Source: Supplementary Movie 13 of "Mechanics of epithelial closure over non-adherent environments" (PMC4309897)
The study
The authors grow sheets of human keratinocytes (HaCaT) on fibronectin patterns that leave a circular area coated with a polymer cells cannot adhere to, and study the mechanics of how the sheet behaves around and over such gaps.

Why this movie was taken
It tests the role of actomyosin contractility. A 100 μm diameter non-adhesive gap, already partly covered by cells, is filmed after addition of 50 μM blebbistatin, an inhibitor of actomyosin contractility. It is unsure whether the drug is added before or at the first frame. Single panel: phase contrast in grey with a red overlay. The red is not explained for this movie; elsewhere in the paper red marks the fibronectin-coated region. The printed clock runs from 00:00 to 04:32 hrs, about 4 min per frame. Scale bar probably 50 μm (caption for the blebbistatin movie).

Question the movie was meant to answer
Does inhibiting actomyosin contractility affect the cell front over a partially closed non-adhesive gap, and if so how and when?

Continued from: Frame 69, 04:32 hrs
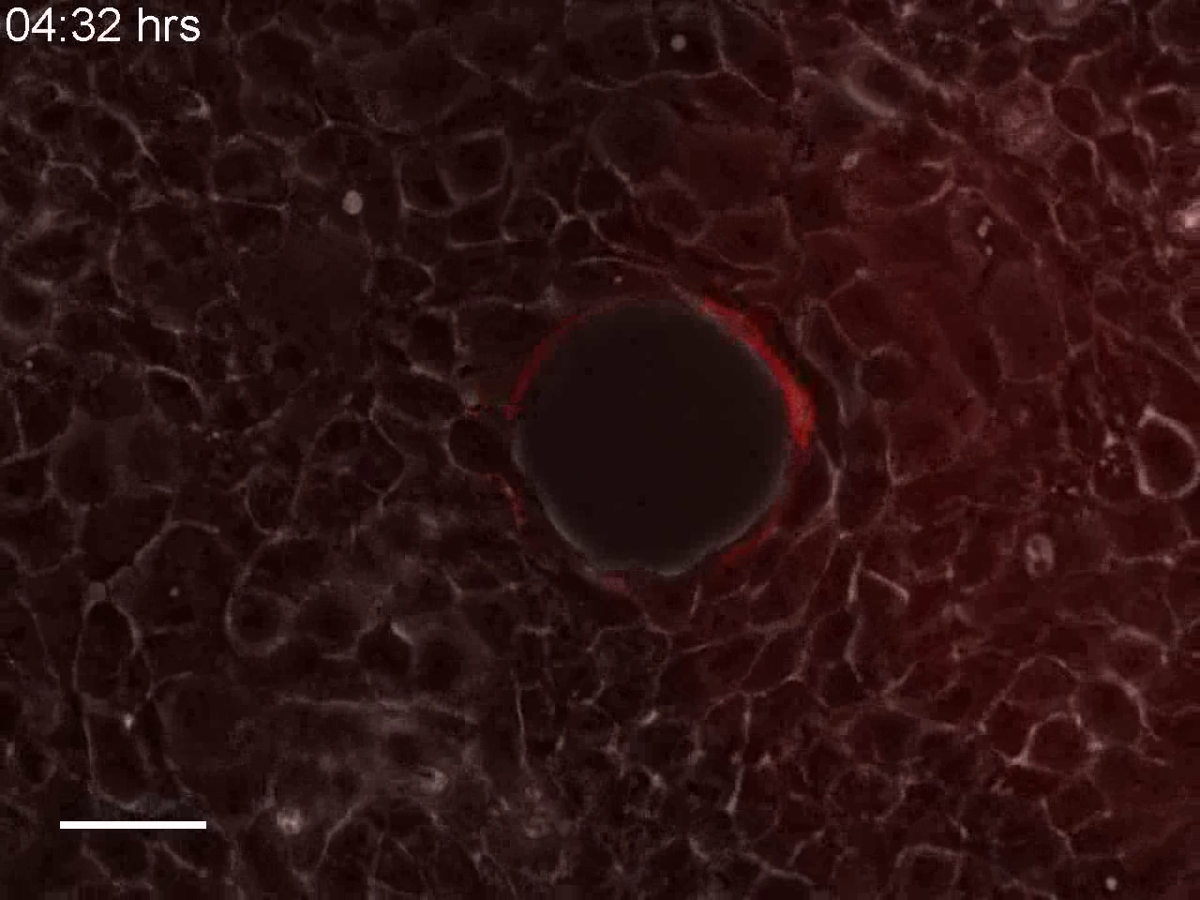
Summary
Keratinocytes grip fibronectin around the disc and each other through junctions, but cannot anchor to the polymer. Their suspended front therefore depends on forces carried through the sheet. At 00:00 they already cover about four fifths of the disc, leaving a smooth, lopsided opening of 45–50 μm. The front changes little for 8 minutes, then retreats abruptly. The opening reaches about 60 μm by 00:20, 70 μm by 00:36 and 77 μm by 00:56. The cover first folds and compacts without visibly tearing, consistent with recoil or outward pull exceeding weakened inward edge tension. From about 01:00 its thick part keeps a nearly constant width and moves outward together with the anchored cells behind it, so that it is carried off the polymer onto fibronectin. A lobe bulges at 01:16, flattens, and is gone by 02:16, when the opening is about 88 μm. The opening then holds at 88–89 μm until 02:56, because losses on one side are offset by small inward shifts opposite. Cover on the side with the brightest border then withdraws by more than 10 μm, and the opening ends near 94 μm at 04:32. It stays rounded, probably through residual tension and the rim's anchorage. Anchored cells remain confluent and drift throughout, yet bridging never resumes.

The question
The movie answers largely. With blebbistatin the front does not merely stall. It retreats from about 00:12, fastest until 00:20 at about 1.2 μm per minute, at half that rate until 00:36, then slowly until the opening nearly matches the disc. Frames 00:00, 00:20, 00:36, 01:16 and 04:32 show this best. Contractility therefore probably holds the suspended front in place as well as helping it advance. An onset within minutes suits the known speed of the drug [PMC4886532]. In the study's untreated movie a similar opening re-widens by only about 4 μm before it closes, which argues against spontaneous retraction. Continued movement on fibronectin, at speeds similar to or below those in untreated sheets, argues against general loss of motility or adhesion. The cause stays inferred: there is no matched solvent control, drug timing is uncertain, and neither myosin nor force is measured. The movie cannot separate an edge cable from sheet-wide contractility. Phototoxicity is possible, since blebbistatin is toxic under blue light [PMC4886532], though the sheet stays intact.

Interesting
1. The cover retreats in two ways: fast shortening by folding, then slower transport with the sheet, with its lobe absorbed gradually. The suspended tissue may behave as a viscoelastic sheet with locally different anchorage. I am confident of the sequence, less of the mechanics. Confocal side views of labelled membranes and myosin, combined with laser cuts and drug washout, could test this.

2. The anchored sheet flows past the disc in one direction at roughly 10–15 μm per hour. The cover is drawn off on the side where cells move away, while the facing front creeps in slightly. The flow is clear; whether it pulls the cover or merely accompanies its retreat is a guess. Comparing gaps in drifting and non-drifting sheets, with traction microscopy and with and without an Arp2/3 inhibitor, would help. The fibronectin layer does not change through the movie, so pulling on the coating cannot be judged.

3. One anchored cell becomes circular by about 02:48 and polygonal again by 03:16, without visible division. This could be transient loss of contact tension or mitosis with failed cytokinesis. I am fairly sure of the shape change, unsure of its cause. Live histone and membrane markers could distinguish them.

